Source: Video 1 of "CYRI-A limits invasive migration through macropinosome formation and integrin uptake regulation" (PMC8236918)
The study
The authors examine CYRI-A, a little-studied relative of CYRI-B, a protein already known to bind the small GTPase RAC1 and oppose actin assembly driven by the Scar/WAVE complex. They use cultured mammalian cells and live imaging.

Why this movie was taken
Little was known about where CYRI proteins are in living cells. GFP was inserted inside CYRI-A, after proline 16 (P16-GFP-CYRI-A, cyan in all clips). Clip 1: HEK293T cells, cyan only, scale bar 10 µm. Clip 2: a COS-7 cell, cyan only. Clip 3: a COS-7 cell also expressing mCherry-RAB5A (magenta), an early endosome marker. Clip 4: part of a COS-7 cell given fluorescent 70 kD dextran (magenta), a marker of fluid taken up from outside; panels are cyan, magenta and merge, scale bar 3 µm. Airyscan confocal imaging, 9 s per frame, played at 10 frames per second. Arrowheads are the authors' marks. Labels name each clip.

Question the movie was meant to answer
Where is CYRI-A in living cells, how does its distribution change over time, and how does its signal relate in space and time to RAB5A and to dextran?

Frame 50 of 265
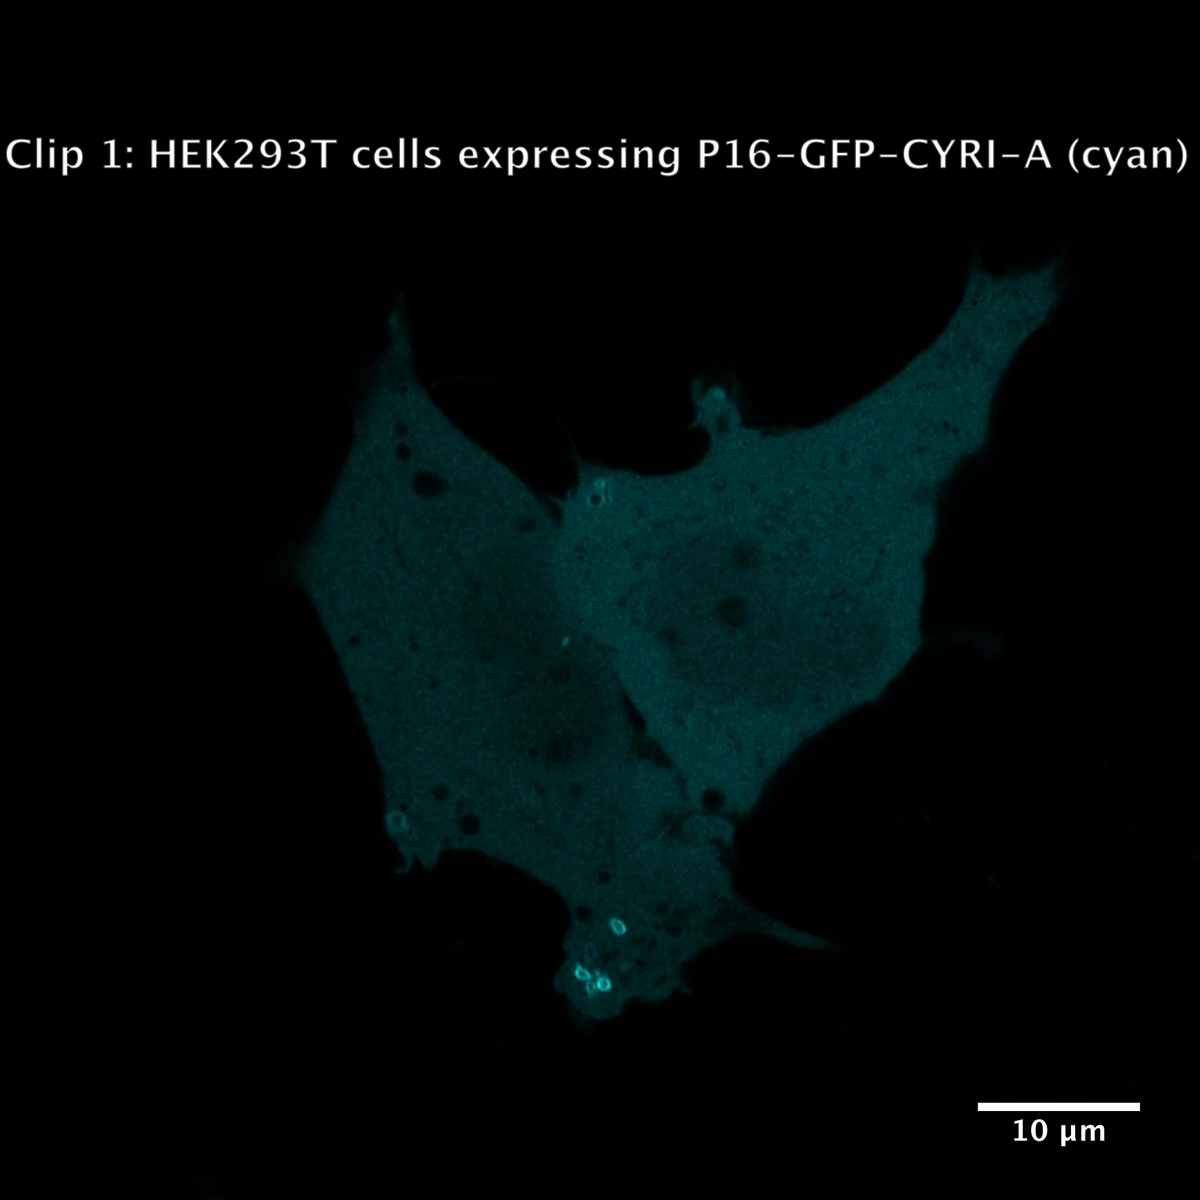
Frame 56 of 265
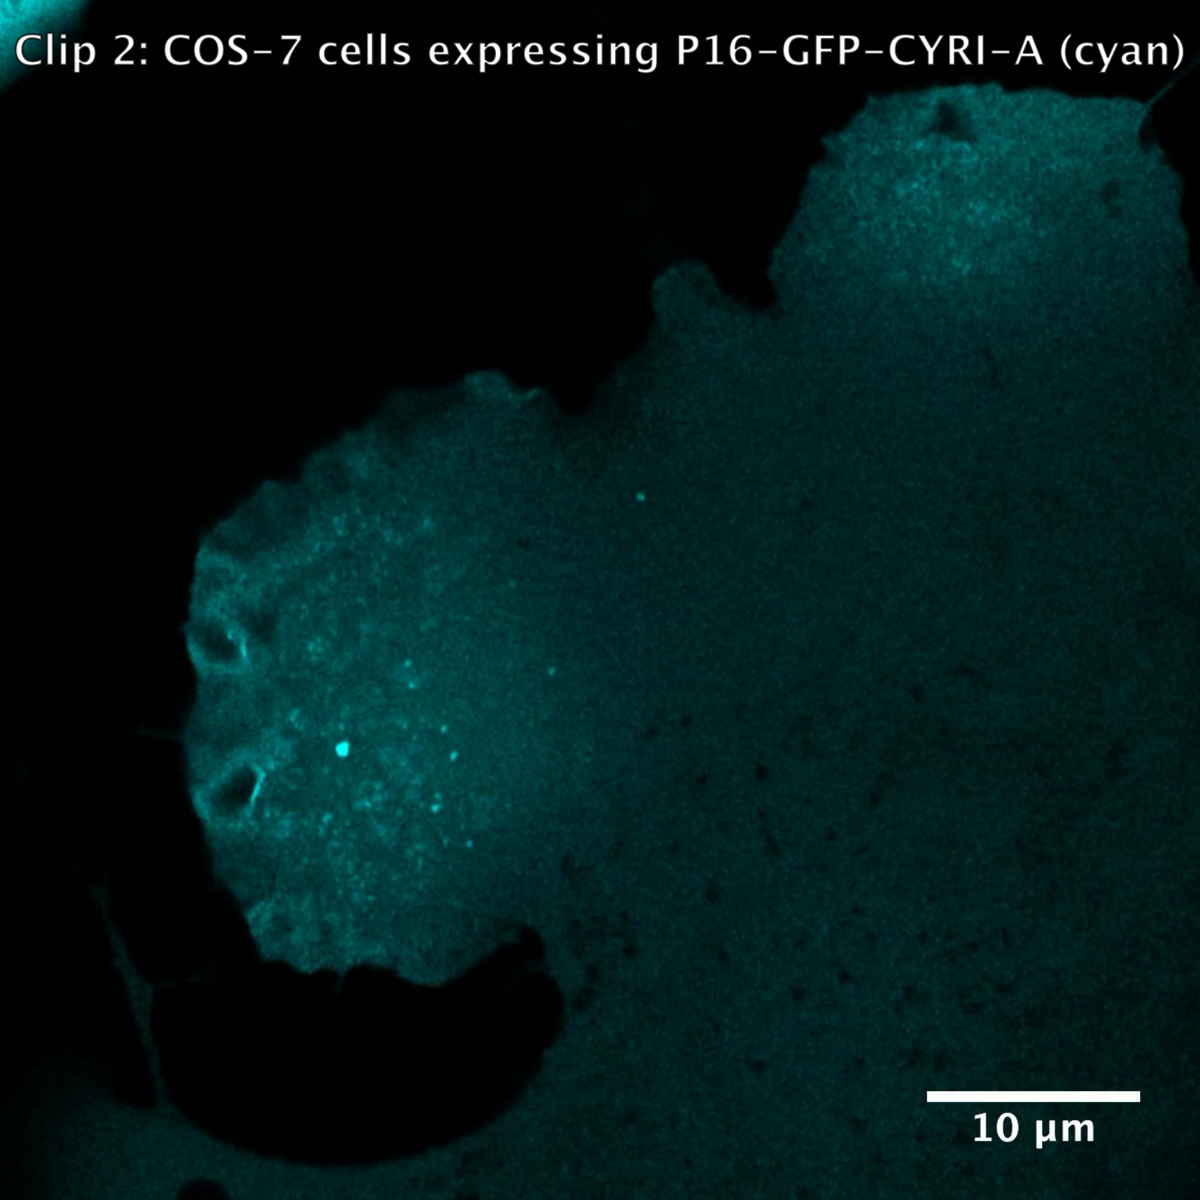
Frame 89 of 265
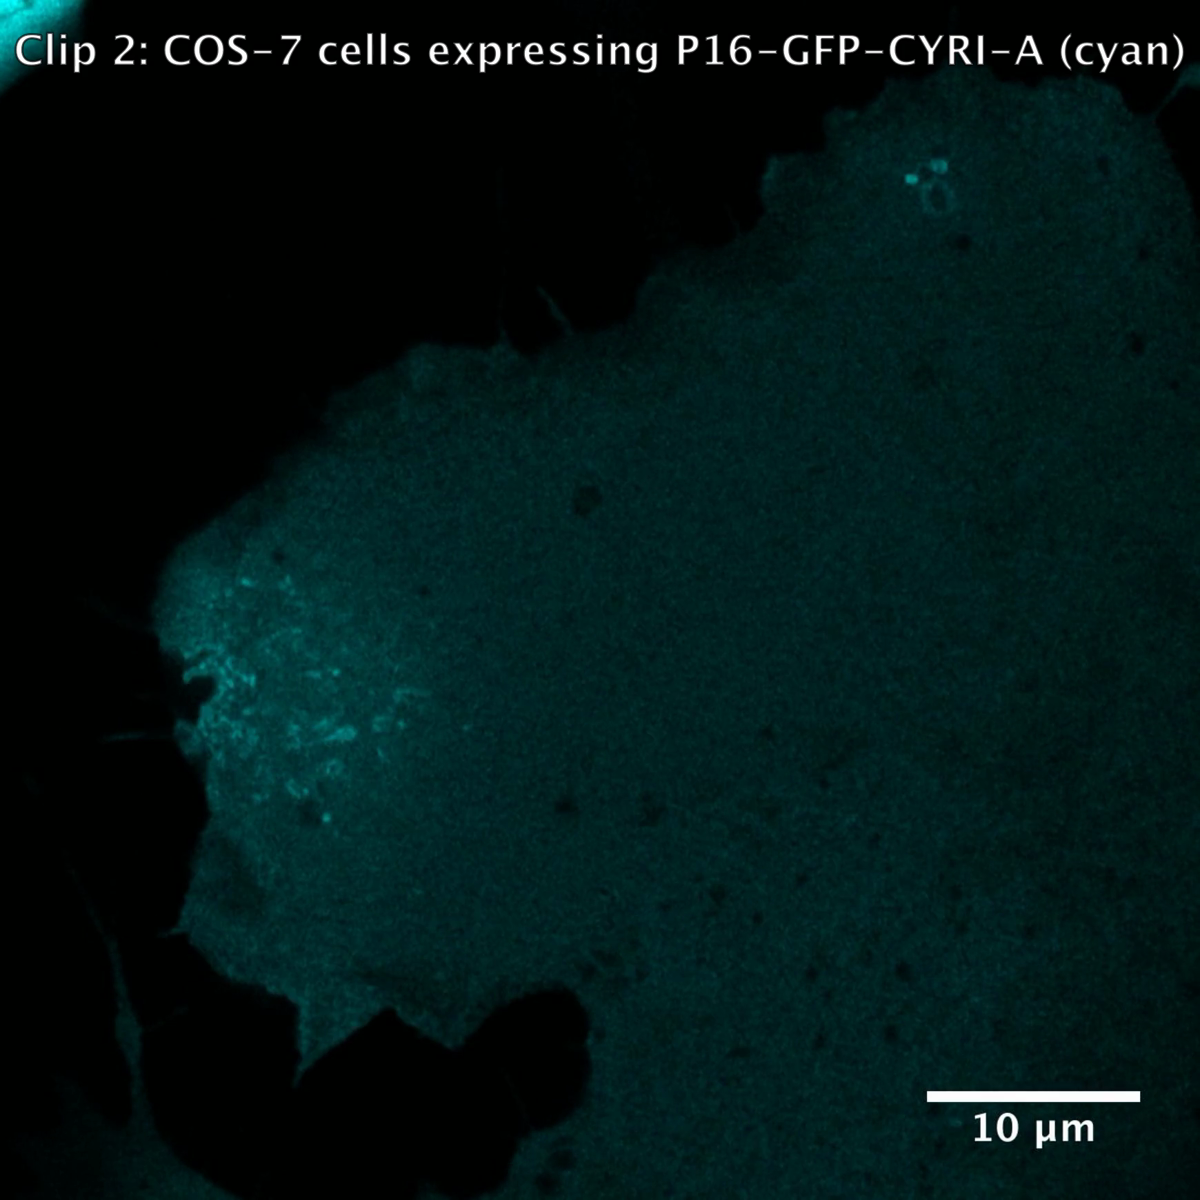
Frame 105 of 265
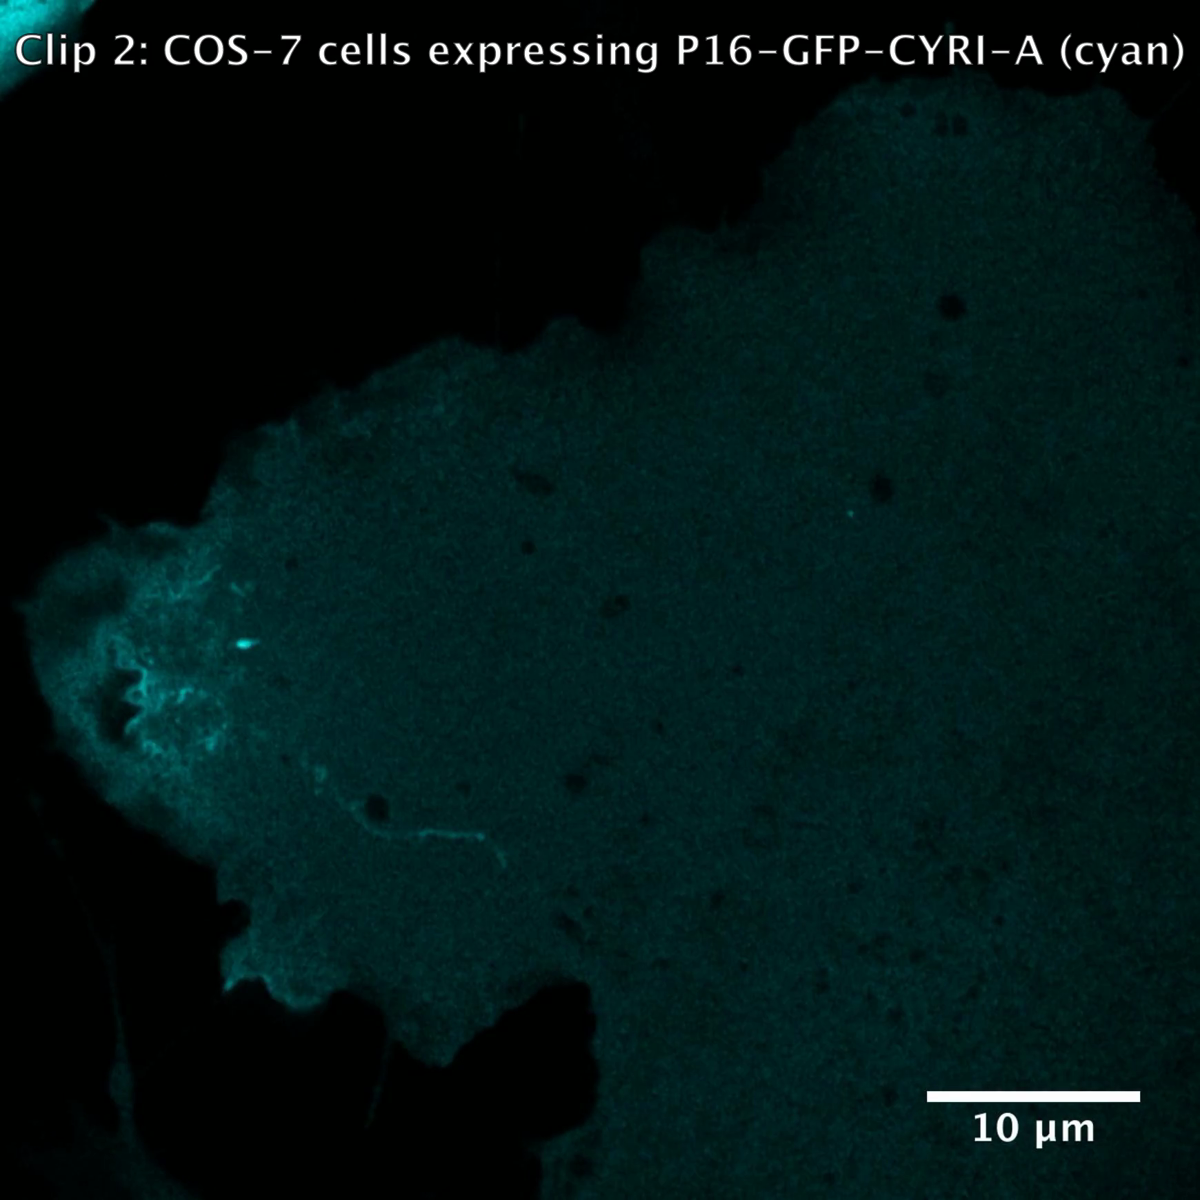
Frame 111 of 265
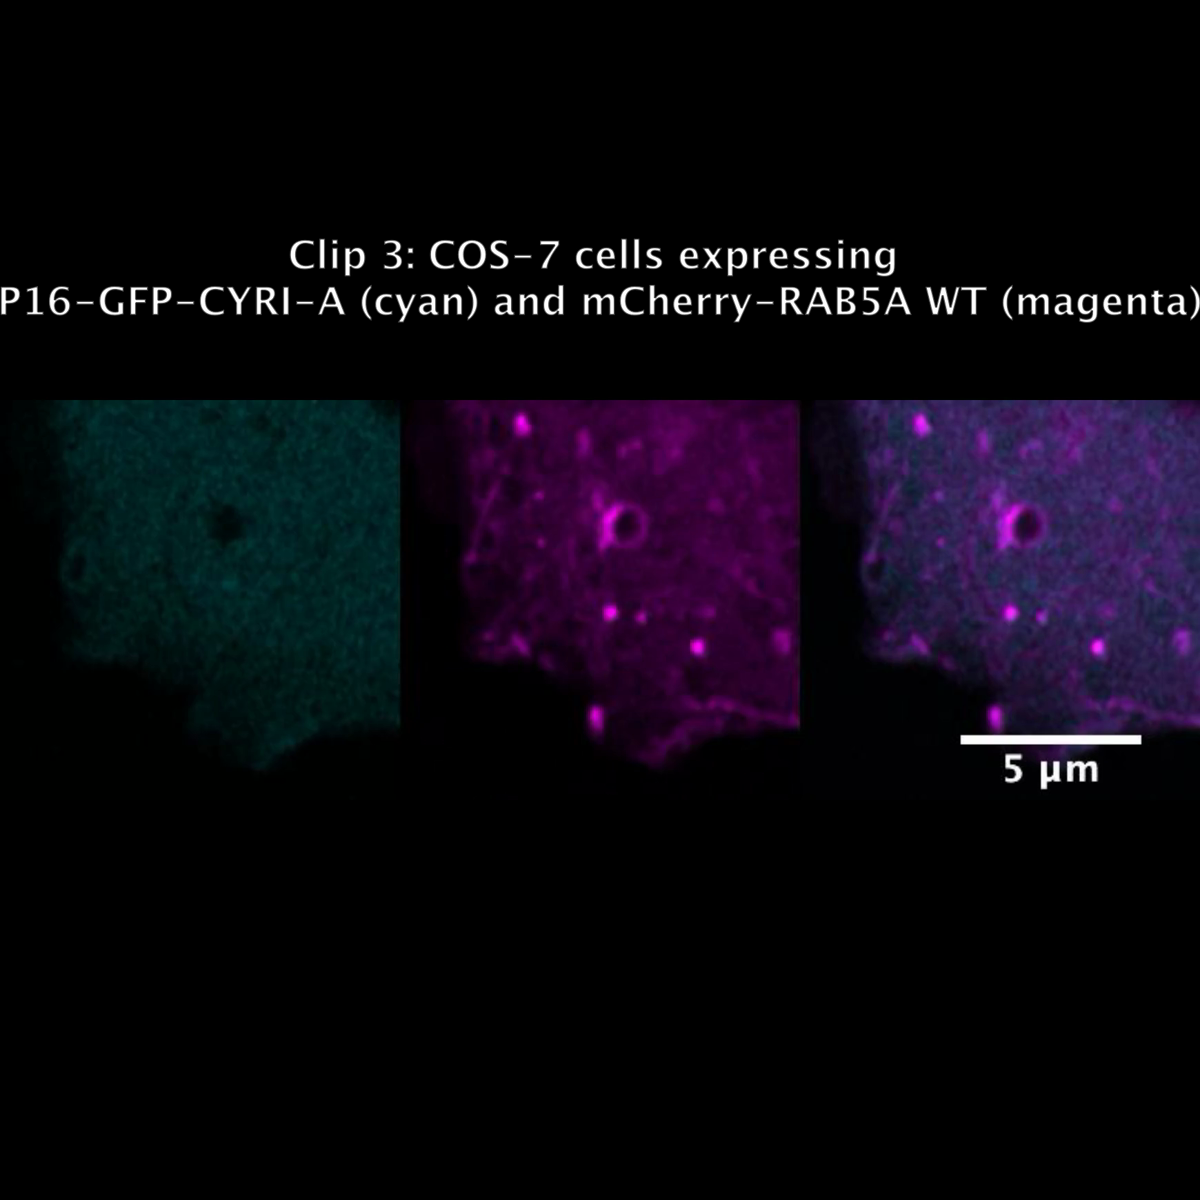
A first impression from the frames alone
A tight cluster of CYRI-A rings loads and unloads as one unit and outlasts the other ring events. Seen: several touching rings are bright at frame 76, form a packed cluster with at least one tubule at 83, and are dim remnants at 89. My notes give none at 73, two at 74, about eight by 77-78, and loss by about 89. No cup is visible beforehand in this plane. Inference: the rings share one recruitment and release signal. They could be lobes of one large compartment that broke up or remained connected, or one ruffle that sealed into many chambers. If each ring ran its own closure-triggered clock, later rings should fade later. The stage lasts a little over two minutes, against about one minute elsewhere, so release may depend on membrane supply or fission instead of a fixed timer.

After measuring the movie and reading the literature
CYRI-A ring cluster fills quickly, empties in turn
In one cell, a packed group of newly made drinking vesicles gathered the actin-braking protein CYRI-A within about half a minute; of seven rings that could be followed as they dimmed, four dimmed nearly together and three dimmed about half a minute later, and two neighbours then appeared to merge.

The tests that would decide this, whether the rings' lumens and membranes are joined (bleaching one ring, dextran, z-stacks), cannot be run on this single-colour, single-plane clip. What follows concerns one cluster in one cell.

The cluster is real. A ruffle bright with CYRI-A at frames 71-73, with a small loop at its edge, is a visible precursor. Two rings follow at 74, three at 75, four at 76, and about six clear chambers plus smaller gaps by 77-78. Signal climbs to 79, is clipped to about 82 and is gone by 91. Steady cytosol and no repeated frames exclude bleaching and splicing.

It does not empty as one unit. Of seven rings followed by their outward edges, four fall through a fixed level at frames 84.4-85.3 and three at 87.6-89.2. Random shifts in tracking keep the groups apart, narrowly for one ring, and move ring H to about 87.4. Clipped peaks could hide a common release only if the late rings were several times brighter; the accelerating loss in ring F argues against that but does not exclude it. The four rings with known birth last 76-102 s, so the long life of the cluster partly reflects overlapping lives. Two isolated events last about 55-70 s, and the paper's own range covers all of these.

Evidence against a per-ring timer also exists: among the four early rings, later birth did not give later release. A shared local signal for those four remains possible.

At 88-90 a bright ring and its dim neighbour give way to one larger ring and then one dark vacuole. Merging is the natural reading, not proved in one plane. In Video 4 clip 3 one touching pair loses its dividing wall at 254 and its CYRI-A by 256, but the wall also seemed open at 247 with CYRI-A rising afterwards. A link between merging and release is therefore weak. Touching rings occur in Videos 2, 4 and 9; no other cluster this large was seen.

The best explanation, inferred, is one ruffle patch sealing into several macropinosomes with overlapping CYRI-A cycles. Light-sheet imaging already shows several macropinosomes per ruffle and fusion of adjacent ones (PMC8355319). The source paper reports single-ring gain and loss; its Fig. 4D zoom leaves out this lobe, and Figs. 4, 5, S2 and S3 do not measure clusters. Only the order of loss within this one cluster is new.

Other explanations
1. One connected, lobed compartment or a shared release signal for the whole cluster (first reader): about 0.2. For: quick joint loading, tubules, 4 of 7 rings falling within a frame despite different births. Against: 3 of 7 fall later and touching rings differ in brightness. Narrow necks or joins out of plane cannot be excluded.
2. Release set by merging or tubule fission: about 0.12. For: B loses its signal within a frame of apparently meeting A; summed A+B signal 32.7k (88), 13.1k (89), 1.0k (90), so mixing alone is not enough. Against: A was already near cytosol level before the meeting, and A-D dimmed without a visible merger.
3. Focus or drift for the whole event: about 0.04. Margin and vacuoles stay sharp; some small rings may still have left the plane.
4. Overexpression exaggerating the clustering: about 0.04, untested.

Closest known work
Nearest: PMC8355319 (opened, passages): lattice light-sheet of macrophages; a single ruffle area frequently gives multiple macropinosomes in a PI3K-rich zone, and adjacent macropinosomes tubulate and fuse. Same arrangement and fate; it uses AktPH, not CYRI-A. What is left as new is only the order of CYRI-A loss within one such cluster (4 early, 3 late).
PMC8236918 (opened, source): same probe and single-ring behaviour; no treatment of clusters found.
PMC11219039 (opened, passages): CYRI-B on cups, vesicles and connected tubules, vesicle lifetime about 40 s, RAB5 about 50 s after internalisation; no cluster result in the passages read.
PMC8980073 (abstract only): early-late macropinosome fusion in Dictyostelium, a later stage.
PMC8325962 (abstract only): recycling tubules on PI3P-positive macropinosomes.

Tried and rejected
Bleaching, rescaling, splices: rejected. Whole-cluster signal as a clock for single rings: rejected, saturation and overlap. Strict birth-to-release timer: not supported, A-D fall together despite different births. Simultaneous release hidden by clipping: tested by decay fits, unlikely but not excluded. Tracking error: 200 shifted trials keep the two groups apart, narrowly for C, with H uncertain by about 2 frames. Area or volume match as proof of A+B fusion: inconclusive, the dark disc's growth (9.6 to 14.5 px) may be focus. Diffuse pool used up by loading (lobe/deep 1.25 at 70, 1.06 at 74, 0.85 at 76): the fall began before the rings and does not recover after release, so not a clean exchange. Fusion-triggered release: septum test in V4 came out mixed. V4 intensity swings (225-229, 247-249) rule it out as a lifetime measure. Not run because impossible here: bleaching one ring, dextran continuity, z-stacks, RAB5 timing.

